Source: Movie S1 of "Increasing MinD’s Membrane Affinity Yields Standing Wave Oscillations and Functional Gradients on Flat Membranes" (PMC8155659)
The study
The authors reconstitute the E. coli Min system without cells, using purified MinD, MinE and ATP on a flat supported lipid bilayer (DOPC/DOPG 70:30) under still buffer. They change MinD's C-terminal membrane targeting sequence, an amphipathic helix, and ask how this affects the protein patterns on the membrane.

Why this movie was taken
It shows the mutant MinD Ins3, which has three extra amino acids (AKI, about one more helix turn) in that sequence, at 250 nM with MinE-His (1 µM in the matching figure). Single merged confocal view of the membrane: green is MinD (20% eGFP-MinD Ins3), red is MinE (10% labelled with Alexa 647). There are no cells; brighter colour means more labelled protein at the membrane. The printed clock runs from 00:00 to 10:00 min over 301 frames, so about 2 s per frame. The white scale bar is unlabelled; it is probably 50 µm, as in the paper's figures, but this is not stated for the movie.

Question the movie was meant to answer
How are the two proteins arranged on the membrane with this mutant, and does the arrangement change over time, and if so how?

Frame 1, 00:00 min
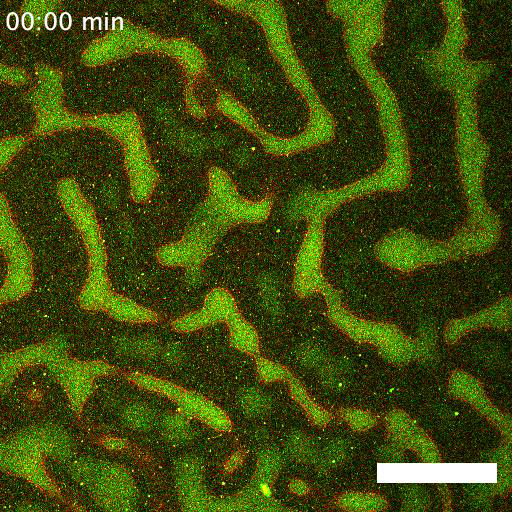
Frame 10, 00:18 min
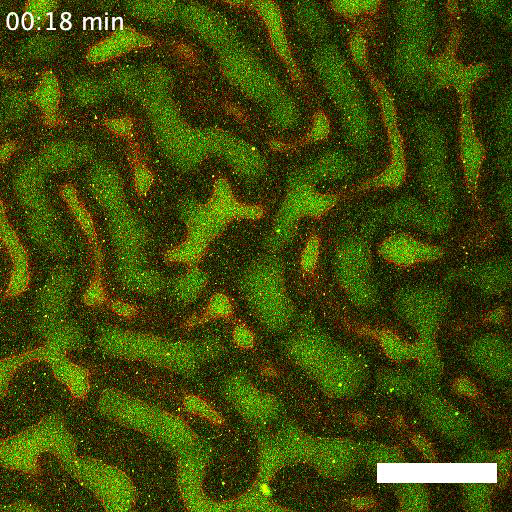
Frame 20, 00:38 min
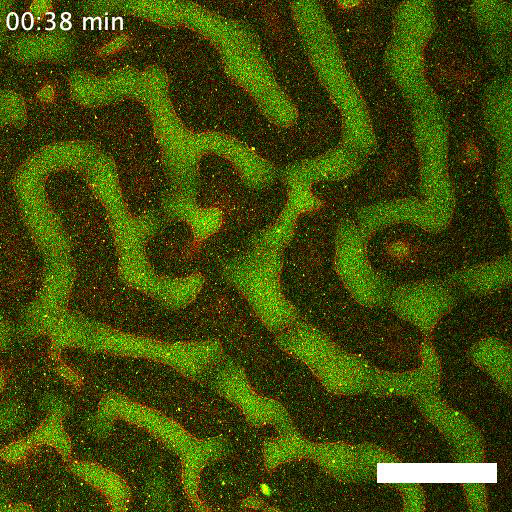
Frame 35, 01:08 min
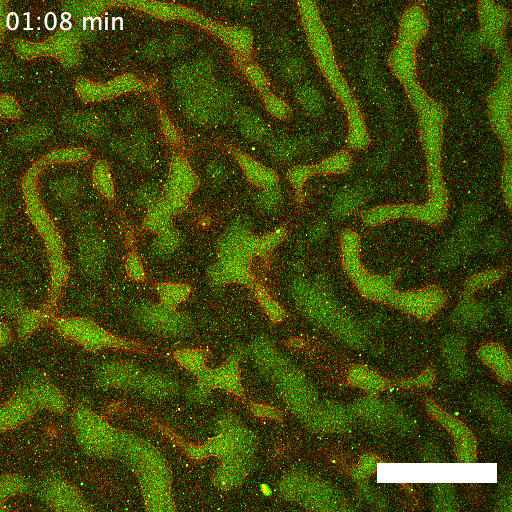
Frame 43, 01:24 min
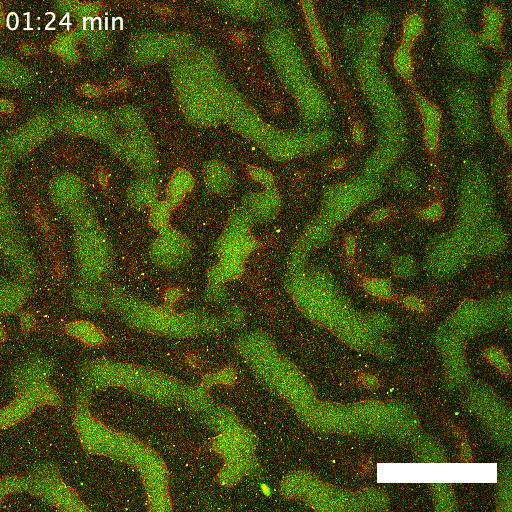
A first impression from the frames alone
Long bands progressively fragment into rods and spots while the oscillation period stays nearly constant, starting locally. Seen: long winding bands at 00:00 to 00:50 become short rods and patches by 10:00 (37 to 72 domains in my earlier count), with handovers still about a minute apart. Small separate patches appear first in the pocket right of centre and left of centre (01:24 to 02:20), then around that pocket (03:08 to 03:24), and only later across most of the field, while left-hand and upper bands stay longer. Inference: disorder may be seeded at a few sites and spread through successive handovers, rather than arise everywhere at once from a global chemical drift.

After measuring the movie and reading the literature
Alternating protein bands break up without slowing
In one film of four, long bands of a bacterial protein that swap places about every minute break into short pieces over ten minutes while the rhythm barely changes; the pieces mostly erode from their existing ends across the whole field, and no spreading outward from the two suspected starting sites could be shown.

MinD Ins3 and MinE fill one set of winding bands, empty it, fill the spaces between, then return. The question is whether the bands break up and whether breakup spreads from a few sites.

The breakup is real in this film. At matched points of the cycle domains rise from 27 to about 70 and mean length falls from 133 to 45 px at three of three thresholds, while nine handover intervals stay within 58 to 64 s. There is no sideways drift. A left-to-right intensity tilt shared by static specks does not create breaks when imposed on early frames.

It does not repeat. S3 and S4 keep their bands for ten minutes and the moving zone of S2 is patchy from the start, so the trend is seen in one of four films. S4 has the same mutant and MinE-His plus a cargo, and the paper's Fig. 5 kymograph is likewise regular.

Several results favour some local growth. Of 383 losses of band axis, 198 touch an existing free end, and loss is about five times likelier near an end than far from one. Ends also regrow, but retraction wins. My earlier claim of independent breaks therefore holds only for new interior breaks, where modest clustering could be missed. The reader's two pockets are truly early.

Spread from those pockets across the field is not supported. Two corners are broken earlier still. Length falls in 36 of 36 tiles. Onset barely follows distance from the pockets (rho 0.13); fronts taking one half-cycle or more per tile would almost always give more, although a front twice as fast would escape the test. Interior breaks are slightly nearer the pockets at first, not significantly, and not later. Likeness between neighbouring tiles is the same forwards and backwards in time, as fixed unevenness would give.

The cause is untested. ATP loss seems unlikely from the amounts used, by inference; light dose is unstated; and relaxation from the starting pattern is as good a guess.

The paper says the appearance varies in space and time between wave-like and patchy, citing this movie, and shows a spot-like region of the same sample, without measuring a direction. The nearest other paper opened, PMC8175580, describes standing wave chaos for wild-type Min proteins in flat chambers. What is left as new is small: a measured loss of band connection at nearly constant period, in one film. Replicate longer films with ATP regeneration and varied light dose would decide.

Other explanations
1. Disorder seeded at the two pockets and spreading across the field: about 17%. For: early pockets, loss at existing ends, non-significant early nearness, fast front not excluded. Against: corners broken first, no outward order at 1 or more half-cycles per tile.
2. Global chemical drift such as ATP loss: about 15% as driver (compatible with the best explanation). For: all tiles change; no ATP regeneration is mentioned in the Methods passages read (2.5 mM ATP). Against: near-constant period; S3 and S4 stable for 10 min; by inference little ATP is used. Needs ATP regeneration, which cannot be tested here.
3. Local MinD loss or photodamage: about 10%. For: band dimming against length loss rho 0.53; partial correlation given starting values 0.30 for length, -0.41 for free ends. Against: the dimming is shared by static specks and does not predict final length (rho 0.09). Laser dose is unstated.
4. Focus, noise or threshold artefact: about 3% (against).
5. Comparing unlike phases: under 3% for the trend, as counts are phase-matched; phase offsets of about -6 to +8 frames across the field do make single frames look more local.
Items 2 and 3 are causes and can overlap with the best explanation, so the figures need not add to 100.

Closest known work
Nearest opened: PMC8175580 (passages), wild-type MinDE in chambers of set height, "standing wave chaos" with fronts continually shifting high- and low-density regions, multistability and intermittency. Same kind of disorder in the same protein system; differs in protein, confinement and ATP regeneration, and the passages read do not follow bands breaking over successive half-cycles.
PMC8155659 (source, opened): same film; states wave-like against patchy variation, no one-way trend or number.
PMC9177070 (passages): standing waves become travelling waves after several oscillations in droplets; same in that the standing mode changes with time, different in outcome.
PMC6922632, PMC5473585: search hits on Min patterns with altered MinE, not opened.
Left as new: only the measured one-way fragmentation at near-constant period, in one film.

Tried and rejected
My first claim that breaks are placed independently of existing ends: narrowed, because that test had left out end-touching losses, which are the majority (198 of 383). My first remark that a slow front remains possible: corrected, since slow fronts are rejected and a fast one is not. Neighbour regression as evidence of spread (p < 0.001): rejected, same when time-reversed. Two front statistics (early excess, forward minus reversed) lacked power. Dimming as cause (rho 0.53): set aside after the speck control. Gaps simply handed to the opposite set: only 11 to 29% of lost axis is occupied at the next half-cycle. Change of pattern scale: spectral peak stays at 80 px, mean wavelength 49 to 42 px. A check returned nothing and was repeated as a check.

